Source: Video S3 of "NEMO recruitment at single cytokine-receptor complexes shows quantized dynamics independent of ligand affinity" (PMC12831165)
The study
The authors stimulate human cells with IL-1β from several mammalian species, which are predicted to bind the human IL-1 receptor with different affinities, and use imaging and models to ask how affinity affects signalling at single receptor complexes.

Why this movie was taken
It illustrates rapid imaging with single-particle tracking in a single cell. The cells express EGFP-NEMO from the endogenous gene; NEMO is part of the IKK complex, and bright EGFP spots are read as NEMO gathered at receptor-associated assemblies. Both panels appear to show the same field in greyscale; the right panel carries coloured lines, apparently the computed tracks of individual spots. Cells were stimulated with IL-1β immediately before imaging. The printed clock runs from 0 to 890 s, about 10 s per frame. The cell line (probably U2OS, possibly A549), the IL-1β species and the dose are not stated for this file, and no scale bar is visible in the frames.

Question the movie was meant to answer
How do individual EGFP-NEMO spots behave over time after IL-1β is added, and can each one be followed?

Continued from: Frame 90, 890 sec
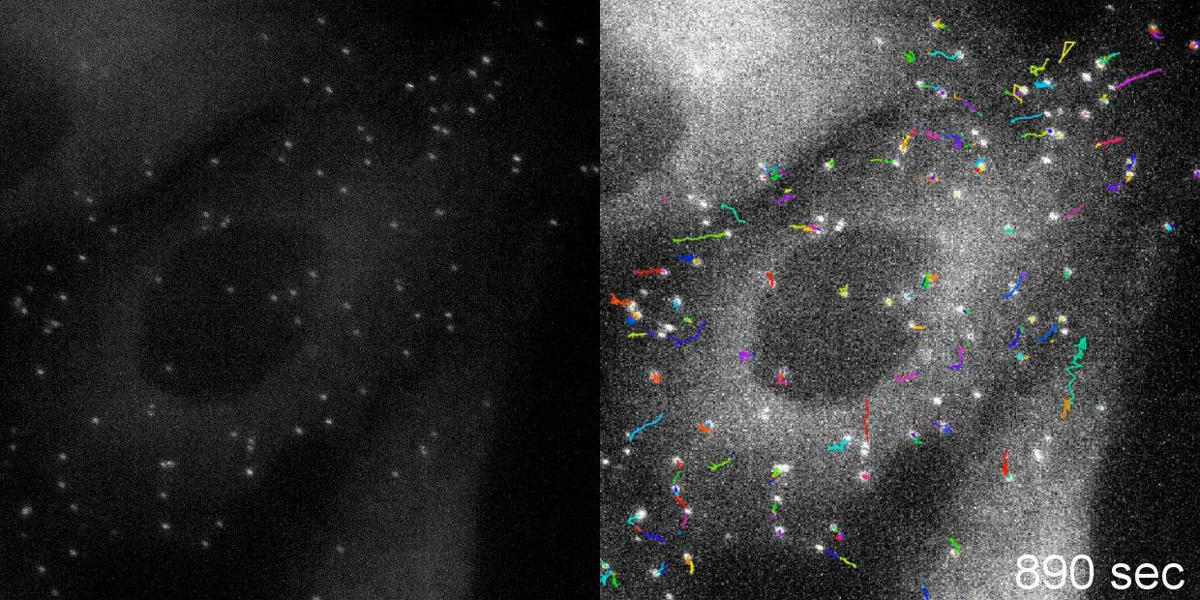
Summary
When IL-1β engages its receptor, MyD88, IRAKs and TRAF6 are known to build K63-linked and, with LUBAC, linear ubiquitin chains (PMC10561168). NEMO binds these, so each EGFP-NEMO spot reports one receptor-associated assembly. At 0 s NEMO is diffuse and cytoplasmic; the perinuclear granules soon fade and are probably background. After a lag of about 60-70 s the cell starts assemblies one by one: just over 20 spots by 160 s, nearly 40 by 280 s, just over 50 by 400 s, nearly 70 by 520 s, about 80 by 640 s and about 100 by 880-890 s. Each typically reaches half its brightness within about 30 s, probably as chains lengthen. Diffuse EGFP fluorescence falls to about a third over the movie, and until about 640 s most spots dim no faster than this, so bleaching can explain most of their fading. Later they dim more than it does, so net NEMO loss is likely, probably through deubiquitinases, and the total NEMO held in spots roughly levels off although their number still rises. Most assemblies stay nearly fixed, but from about 550 s, and mainly after 640 s, about ten come loose and travel. NEMO stays largely out of the nucleus. NF-κB itself is not imaged, so the downstream response is unseen.

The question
The movie answers this partly. Individual NEMO spots appear asynchronously, brighten quickly, and mostly persist nearly in place. The 160, 520 and 760 s frames show staggered onsets and compact tracks. The assembly low on the left nuclear rim can be followed through a nearly complete life, from 60 s through its peak to near background at about 590 s, while one on the upper-left rim lasts from 270 s to the end. Most fixed spots can therefore be followed, but not every one: some visible spots lack tracks, some tracks outlast their spot, one old spot gains a new track, and released spots jump or meet neighbours, notably below the nucleus at 550-890 s. Complete lifetimes are poorly defined because most assemblies outlast the movie. With one main cell and an unstated ligand, it says nothing about affinity.

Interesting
1. Onsets continue for almost 15 minutes after a single addition of ligand, and the count climbs by about 15 in each 120 s until 520 s, without slowing. Nucleation may be a rare, random step at each receptor, or ligand capture may be slow. Continued onset is well supported, the cause is not. Washing out IL-1β, or imaging labelled IL-1R1 and MyD88 with NEMO, would separate these.

2. Several assemblies that had been nearly stationary for five to eleven minutes suddenly start moving, while still bright. This looks like release from an anchored site, perhaps endocytosis of the whole receptor complex with its ubiquitin scaffold; loss of a cortical tether is an alternative. I am confident of the switch, less of its cause. Dynamin inhibition and Rab5 co-imaging would test it. The slow inward creep of peripheral assemblies is separate and could reflect cortical actin flow.

3. The brighter neighbouring cell, apparently richer in NEMO, shows few clear spots. A spot of typical brightness would stand out clearly against its cytoplasm, so excess diffuse NEMO is unlikely to hide its assemblies. It may have fewer receptors, or its assemblies may lie out of focus. Adjacent cells in another of the paper's movies also differ strongly in spot number. Confidence is moderate at best. TIRF of its lower membrane and surface IL-1R1 measurements in many cells would test this.

